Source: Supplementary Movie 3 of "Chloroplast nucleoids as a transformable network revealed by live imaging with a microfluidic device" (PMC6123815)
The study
The authors film chloroplast nucleoids (DNA-protein bodies holding the chloroplast genome) in living cells of the unicellular green alga Chlamydomonas reinhardtii. Each cell is about 5-10 µm and has one chloroplast. Cells are trapped in a microfluidic chamber with flowing TAP medium, and confocal Z-stacks are taken periodically over many hours.

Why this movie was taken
It follows a single cell of the moc (monokaryotic chloroplast) mutant, which lacks normal function of MOC1, a chloroplast Holliday junction resolvase. Before division, its chloroplast nucleoids are aggregated into one, whereas wild type has 5-10. Yellow is HU:YFP, a nucleoid protein fused to YFP, marking chloroplast nucleoids; red is chlorophyll autofluorescence, marking the chloroplast. One merged panel. Playback is about 2,000 times real speed; no clock or scale bar is visible in the two frames checked, and the frame interval is not stated. How the Z-stacks were combined is not stated.

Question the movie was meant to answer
How do the number, position, size and brightness of the HU:YFP signals change over time in a moc cell, around and after cell/chloroplast division?

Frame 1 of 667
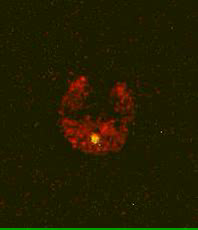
The single cup-shaped chloroplast of this Chlamydomonas cell holds many copies of the chloroplast genome, packed with proteins into nucleoids that HU:YFP labels. Chlorophyll autofluorescence outlines the cup: two lobes flank a chlorophyll-free space, where the nucleus and cytosol normally sit, and join a thick base, which usually houses the pyrenoid. Wild-type cells spread their genomes over 5-10 nucleoids, so each daughter chloroplast is likely to inherit some at division.

Copies of the genome become joined through recombination and replication, and MOC1 normally cuts the four-way Holliday junctions between them. Without that cutting, the DNA molecules of the moc mutant probably stay linked and collapse into one mass. The movie tests what follows when a chloroplast divides with its DNA gathered in one body: whether the nucleoid splits, goes to one daughter, or later disperses.

The cell is now undivided, with one continuous-looking chloroplast and no cleavage furrow. Nearly all detectable HU:YFP sits in one compact, bright focus in the basal chloroplast, the expected monokaryotic state. A tiny speck beside it is too close to noise to count as a second nucleoid. HU:YFP reports nucleoid protein, so small, DNA-poor nucleoids could still lie below detection elsewhere in the cup.

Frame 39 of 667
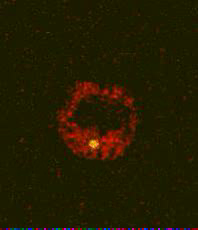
The chloroplast changes from an open cup to an almost closed ring around the chlorophyll-free cytosol, while its genomes stay gathered in one body. The lobes first grow thinner and curve toward each other, then meet across the former opening late in the interval. The lobes may be reshaping or growing around the cell's anterior, or the cell may have turned within the chamber so that the imaged volume now misses the cup's mouth. Turning about the base-to-apex axis, or a slight tilt, would fit best, because the thick base and nucleoid barely move.

The HU:YFP focus keeps about the same size and brightness and never splits, and the speck beside it does not persist, which supports reading it as noise. The nucleoid therefore seems stably held in the basal stroma, indifferent to the reshaping of the lobes. A narrow chlorophyll-poor gap has appeared beside it, but one faint gap in such patchy signal is not evidence of a cleavage furrow, so the chloroplast still counts as undivided.

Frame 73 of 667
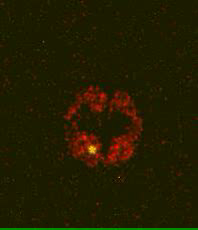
The chloroplast is dividing, with its visible DNA body entirely on one side. The notch in the base deepens quickly from the cytosolic side outward: chlorophyll signal in it falls from near that of its flanks at the start to about a quarter by frame 65. The cleft then crosses nearly the whole base, although faint chlorophyll signal can still span its outer edge, so complete separation is not certain. A shallower anterior notch persists roughly opposite, as one division plane through the whole cup would predict. I was too cautious about the gap earlier; its fast, lasting deepening makes it a probable division cleft, although some turning of the cell may add to it.

*Chlamydomonas* chloroplasts form FtsZ rings when they divide (PMC12462475), and algal plastid division usually also involves dynamin-related proteins; none is labelled here. In the paper's wild-type movie the nucleoids scatter into many small points before the cleft cuts in, so every daughter receives several. Here the HU:YFP focus does not scatter, stretch or split, and no focus is detectable in the other half. The linked genomes are probably too entangled to be shared out, so unequal inheritance looks likely.

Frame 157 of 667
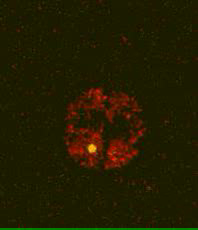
The half without the main nucleoid begins to show HU:YFP of its own, soon after the division cleft cut the chloroplast base. At first its base holds only weak, unsettled signal; from about frame 145 a faint point holds one place there, clear when neighbouring frames are averaged and absent from matched places in the nucleoid-rich half. It is only a few percent of the main body's signal. It could be a few inherited genomes gathering HU:YFP after lying too sparse to detect, or DNA that escaped the mass unseen.

The cleft remains deep, and faint chlorophyll across its outer edge weakens late but keeps returning, so a last bridge or overlap above or below the imaged volume cannot be excluded. Late in the interval, chlorophyll-bearing tissue also reaches inward from the anterior side near the line of the cleft and begins to subdivide the cytosolic space. The daughters have not separated, and completed cytokinesis cannot be judged without a membrane marker.

The main HU:YFP focus stays compact and whole. Fission is therefore proceeding without visible partitioning of the large nucleoid.

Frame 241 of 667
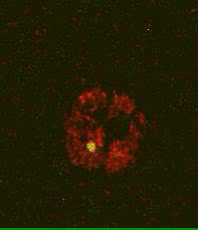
The second nucleoid is being built up: in the half that missed the main body, a small HU:YFP point stays at one site in the base throughout the interval and roughly doubles in brightness. Patchy chlorophyll or noise would not hold one place and strengthen, so this chloroplast now has a nucleoid, though still only about a tenth of the large one's displayed signal. Replication of a few inherited genomes, compaction of sparse DNA, or added HU:YFP could each brighten it. The large nucleoid neither splits nor moves and sheds no visible fragment.

The chloroplast halves now look separate on both sides of the cytosol. The basal cleft persists, and the anterior gap stays in line with it, as expected if one division plane cuts through the whole cup. The overall outline stays rounded, probably because the daughters remain inside the mother wall, as is usual in *Chlamydomonas*. Both halves also begin to enlarge. The cytosolic space becomes narrower and more filled with chlorophyll in the nucleoid-rich half than in the other, so each chloroplast seems to be shaping its own cup.

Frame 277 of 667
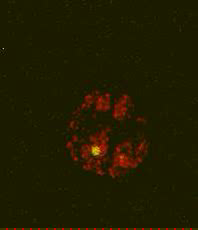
Both daughter chloroplasts now hold a nucleoid that stays put, still of very unequal size. The small HU:YFP point in the half without the main body remains at the same place in its base, with brightness about level after its earlier rise, so whatever DNA and protein it has gathered is being retained. Its source is still unseen: genomes inherited below detection would fit, but escape of a little DNA from the mass cannot be excluded. The main nucleoid remains compact and unsplit.

The daughter chloroplasts stay divided by the basal cleft and the anterior gap. Chlorophyll-bearing tissue largely fills the nucleoid-rich half, leaving a smaller cytosolic space there than in its sister, as if each chloroplast were wrapping its own cytosol. No cleft develops within either half, so there is no sign of a second division. The sudden chlorophyll dimming at the end comes with a quieter background and a shift of the whole cell, so it reflects an interruption in imaging rather than pigment loss.

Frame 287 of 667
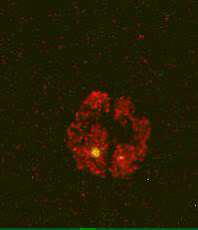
The half without the main nucleoid keeps its small HU:YFP body, and nothing else about the two nucleoids changes in this short interval. The point stays at the same place in the base and is compact and distinct at the end, while scattered noise comes and goes elsewhere. Its brightness flickers from frame to frame, so I would not call this interval growth. The large nucleoid neither shrinks nor sends out a visible fragment, which favours the small body growing on DNA already in this chloroplast over DNA newly shed from the mass, although transfer below detection cannot be excluded.

Chlorophyll signal recovers throughout both halves at once, too fast and uniform for pigment synthesis, which supports the earlier dimming being an imaging effect. The basal cleft remains, aligned with the anterior gap. The daughters therefore still look divided, and the nucleoid-poor chloroplast curves around its own cytosolic space.

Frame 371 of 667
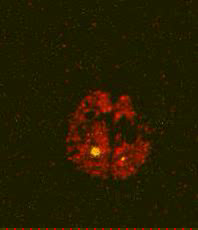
The nucleoid-poor chloroplast goes on building its small nucleoid and now develops a second, much fainter one. The main small HU:YFP point holds its place in the base and brightens by roughly a third, a gradual gain that fits replication, compaction or added HU:YFP better than flicker. From about frame 305 a minute second point appears on the outer flank of the same chloroplast, towards the anterior, and recurs there in successive frames; averaging brings it out, and no such point appears on the nucleoid-rich flank. It starts far from the large nucleoid and on the opposite side of its own chloroplast from the division plane, which makes it hard to see as a fragment just shed by the mass. A few genomes scattered through this stroma would fit. The large nucleoid stays in place and whole.

The same chloroplast's thin outer lobe, joining base to anterior part, becomes weaker and patchier but still bridges them. Late on, faint chlorophyll starts to appear on the opposite side, along the division plane. The daughter cup is probably reshaping or turning. The original division plane persists and the daughters remain together.

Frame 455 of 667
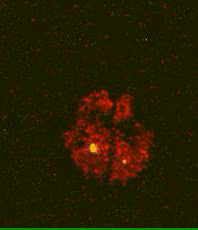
The nucleoid-poor chloroplast now carries two HU:YFP bodies, and the fainter one is moving inward along its outer flank. The main small nucleoid stays in the base and brightens further, by about a third. The minute one persists throughout at about a sixth of its brightness and drifts steadily from the anterior flank toward the level of the base, still about 30% of the pair's width from the other. Its smooth, continuing path shows it is a real body rather than noise. It may ride with the chloroplast envelope or thylakoids as the lobe reshapes, or be carried through the stroma. The large nucleoid sheds no visible fragment.

The cup of this chloroplast is also turning its opening. A chlorophyll strip along the division plane, absent before, links anterior lobe to base from about frame 390 and stays, while the thin outer lobe weakens. Individual frames make the strip look broken, including the last, but averaged frames keep it. A notch draws in on the outer flank, yet no cleft forms within either half, so reshaping or rotation of the daughters explains this better than a second division.

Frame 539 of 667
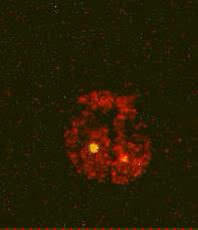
The two new nucleoids of the nucleoid-poor chloroplast fuse into one. The minute HU:YFP body moves in from the outer flank in steps, closing part of the gap at about frames 450-460, pausing, then crossing the rest between about frames 490 and 505. The small nucleoid briefly points toward it, with a short extension at frames 503-513, then rounds up as a single body. It ends about a fifth brighter, roughly the signal the incoming body carried, as expected if their DNA and HU:YFP were combined. The new nucleoid therefore grows partly by coalescence as well as by its slow gain in brightness. What pulls the bodies together is not labelled; HU binding, DNA recombination or simple diffusion followed by sticking are possible.

The large nucleoid stays round and whole on its own side of the division plane and takes no visible part. In the nucleoid-poor half, the strip along that plane keeps joining the anterior lobe to the base, while the outer flank is now open. The nucleoid-rich half's outer flank turns patchy after about frame 520, too weak a change to call a second cleft.

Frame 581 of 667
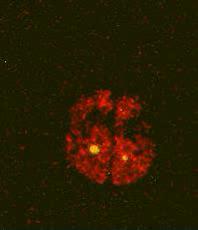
Each daughter chloroplast now holds one stable nucleoid, of very unequal size, and neither visibly exchanges DNA with the other. The fused HU:YFP body stays at one site in the nucleoid-poor base as a compact, single spot and keeps the extra size and brightness it gained when the two bodies merged, so the merger was lasting. No body reappears on the outer flank, as expected if the second one was absorbed rather than drifting out of the imaged volume. The large nucleoid stays round and whole; without normal MOC1 function, its genomes probably remain linked. The contrast suggests that a moc nucleoid may join others readily while rarely coming apart.

The nucleoid-rich chloroplast's patchy flank stays open early, then forms a continuous arc to its anterior lobe from about frame 560, arguing against a second division there. In its sister, the strip along the division plane joins lobe to base throughout, leaving the cup open on its outer side. The basal cleft and anterior gap remain aligned, and the daughters stay together.

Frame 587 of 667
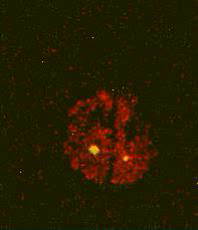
Both daughter chloroplasts keep their unequal nucleoids unchanged over this very short interval, as expected if each DNA body is stably held in its own stroma. The large HU:YFP focus stays round and whole, and the small one stays compact at its usual site. Its slight flicker in brightness is no evidence of replication or of DNA arriving from its neighbour, and no further focus recurs in either half.

In the nucleoid-poor chloroplast, the strip beside the division plane joins the anterior lobe to the base, while the outer flank stays open, so its cup still faces sideways. The sister's outer arc looks patchier in the last frame, but one frame in such grainy signal does not show that it has opened. The basal cleft remains between the daughters; faint chlorophyll over its inner part at the end is also too brief to read as rejoining.

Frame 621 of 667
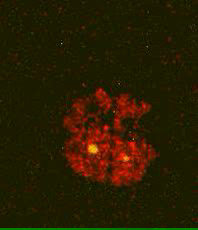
The nucleoid-poor daughter chloroplast is enlarging as a sideways-facing cup, while both DNA bodies stay as they were. Its anterior lobe extends outward and its chlorophyll-bearing area grows by about a tenth. The strip along the division plane still joins that lobe to the base, so lobe, strip and base form a C around a cytosolic space open on the flank away from its sister. The strip grows thinner late on but still joins them. This is probably a daughter building its own cup as it grows, though rotation could add to it. That this half grows with only a small nucleoid suggests that its inherited proteins and few genomes suffice for now.

The nucleoid-rich chloroplast develops a shallow notch on its outer flank, but chlorophyll still bridges it. The basal cleft looks blurred in the last, unusually bright frame, which is weak evidence for rejoining.

The large HU:YFP focus neither splits nor sheds a visible fragment. The small one flickers at its usual site, so the unequal inheritance persists without visible redistribution.

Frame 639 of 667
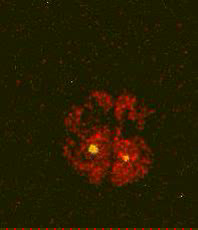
The two daughter chloroplasts remain separate, each keeping its own unequal nucleoid. The basal cleft blurs briefly, then clears into a channel running from the cytosolic side to the periphery, so the late blurring I noted last time was not rejoining. The small HU:YFP body looks diffuse and weak early on, then stays compact at its usual site. That dip is within its flicker, so I would not infer that its DNA dispersed and recondensed. The large nucleoid stays whole and sheds no visible fragment; its genomes probably remain linked.

The anterior lobes are still being remodelled, or drifting in depth. In the nucleoid-poor chloroplast, the strip along the division plane becomes thin but still links lobe and base when neighbouring frames are combined, while the lobe's outer end bends toward the base. This might begin to close its sideways opening, although that flank remains open. The sister keeps a notch on its outer flank, but chlorophyll still joins lobe to base there, so nothing supports a second cut. The dimmer chlorophyll of the last frame is ordinary frame-to-frame variation.

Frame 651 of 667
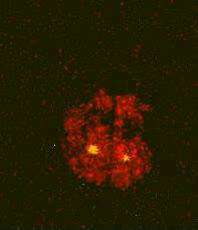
Both DNA bodies stay in their own daughter chloroplasts, still very unequal, while the thin lobes around the cytosol keep shifting. The large HU:YFP focus remains whole, and its slightly broader final shape is within flicker. The small one holds its usual site with no trend in size or brightness over this short interval, so its genomes are being kept, and any further growth is too slow to see here. Nothing visible passes to it from the sister.

The nucleoid-rich chloroplast's outer flank stays joined to its anterior lobe, which further weakens the case for a second division there. In its sister, the strip along the division plane remains a thin link between lobe and base, and the lobe's outer end reaches faintly toward the base at the close. The cup may be enclosing its cytosol, but the outer link is too faint to call closure.

The basal cleft blurs midway, clears, then blurs again in a bright last frame. Its outer notch persists, so the daughters probably remain divided.

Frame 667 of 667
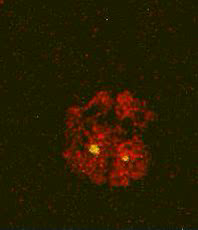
The movie ends with the chloroplast divided in two and its DNA still shared very unequally, but with an established nucleoid in each half. The basal cleft clears repeatedly into a channel between the daughters, so the blurring I noted last time was not rejoining. In the nucleoid-poor chloroplast, the strip along the division plane weakens and is broken in most frames, leaving the anterior lobe poorly connected to the base. A thin lobe reshaping or shifting in depth is likelier than a second cut, which no cleft supports.

Both HU:YFP bodies stay compact and in place. Across the movie, the large nucleoid never visibly split. The small one appeared only after the cleft had cut the base, in the half that had shown no focus; it strengthened about sixfold from its first clear appearance, partly by fusing with a second minute body, while both chloroplasts enlarged by about 70%. The simplest explanation is that a few genomes, initially too sparse to detect, were inherited there and later multiplied and gathered. The main mass probably stayed whole because, without normal MOC1 function, its genomes remained linked; HU:YFP alone cannot prove either point.

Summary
In *Chlamydomonas*, one cup-shaped chloroplast holds many genome copies and must divide with the cell. Wild type spreads these genomes over 5-10 nucleoids, and in the paper's wild-type movie they scatter into many small points before cleavage, so each daughter receives several. Without normal MOC1, unresolved junctions probably keep the genomes linked. Times are frame numbers, because no clock or frame interval is given.

At frame 1 the undivided chloroplast carries one prominent HU:YFP nucleoid in its base. The cup closes to a ring by frame 39, and a cleft cuts into the base beside the nucleoid at about frames 40-65, with an anterior gap in line. The nucleoid does not scatter and goes whole to one half. In the other half, weak signal settles into a faint point by about frame 145 and strengthens steadily. A second minute body appears on that chloroplast's outer flank at about frame 305, moves inward and fuses with the first at about frames 490-510. One nucleoid per daughter then persists to 667. Both chloroplasts enlarge by about 70% while staying together, probably inside the mother wall. The nucleoid-poor one reshapes into a sideways-facing cup; no second division is supported.

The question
Visible nucleoid number goes from one (to about frame 140) to two, then three (from about 305), then back to two after fusion (about 505). The large body keeps its basal position and compact form; its footprint grows by roughly a fifth, but its core is saturated in the display, so its brightness cannot be compared. The small one is about 5% of the large one's displayed signal when first clear, about 9% at 241, 20% just before fusion, 24% after it and 27% at the end. Those ratios are upper limits because of the saturation. Unequal inheritance is therefore clear for detectable HU:YFP, as is the later build-up of a new nucleoid by gradual gain and by fusion. The second moc cell filmed in the paper also shows minute bodies gathering into the new nucleoid. Less clear is where the first DNA came from: undetected inherited genomes seem likeliest, but transfer below detection is possible. HU:YFP is not a DNA measurement.

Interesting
1. The cleft forms beside the nucleoid, although the nucleoid starts near the middle of the base. The mass might deflect the division machinery, or the plane may have missed it by chance. Confidence is high for the position, low for the cause. Imaging labelled FtsZ with HU:YFP across many moc divisions would test this.

2. The second minute body drifts slowly along the outer flank, then closes on the small nucleoid in two quicker steps and merges, and the merged body gains about the signal it brought. It might be carried by the reshaping envelope or thylakoids, pulled in along a stretched DNA strand, or meet the other by diffusion and stick. Confidence is high for the fusion, low for the cause. Faster three-dimensional tracking with a DNA dye and membrane marker, with and without recombination or HU function, could distinguish these.

3. The nucleoid-poor chloroplast enlarges as much as its sister, although its HU:YFP starts below detection. Inherited proteins or a few genomes may sustain it, so inheriting the large nucleoid may not be needed in the short term. Confidence is high for the enlargement of its imaged area, low for long-term function. Following separated daughters, with single-cell chloroplast DNA quantification, photosynthesis and growth measurements, would test this.

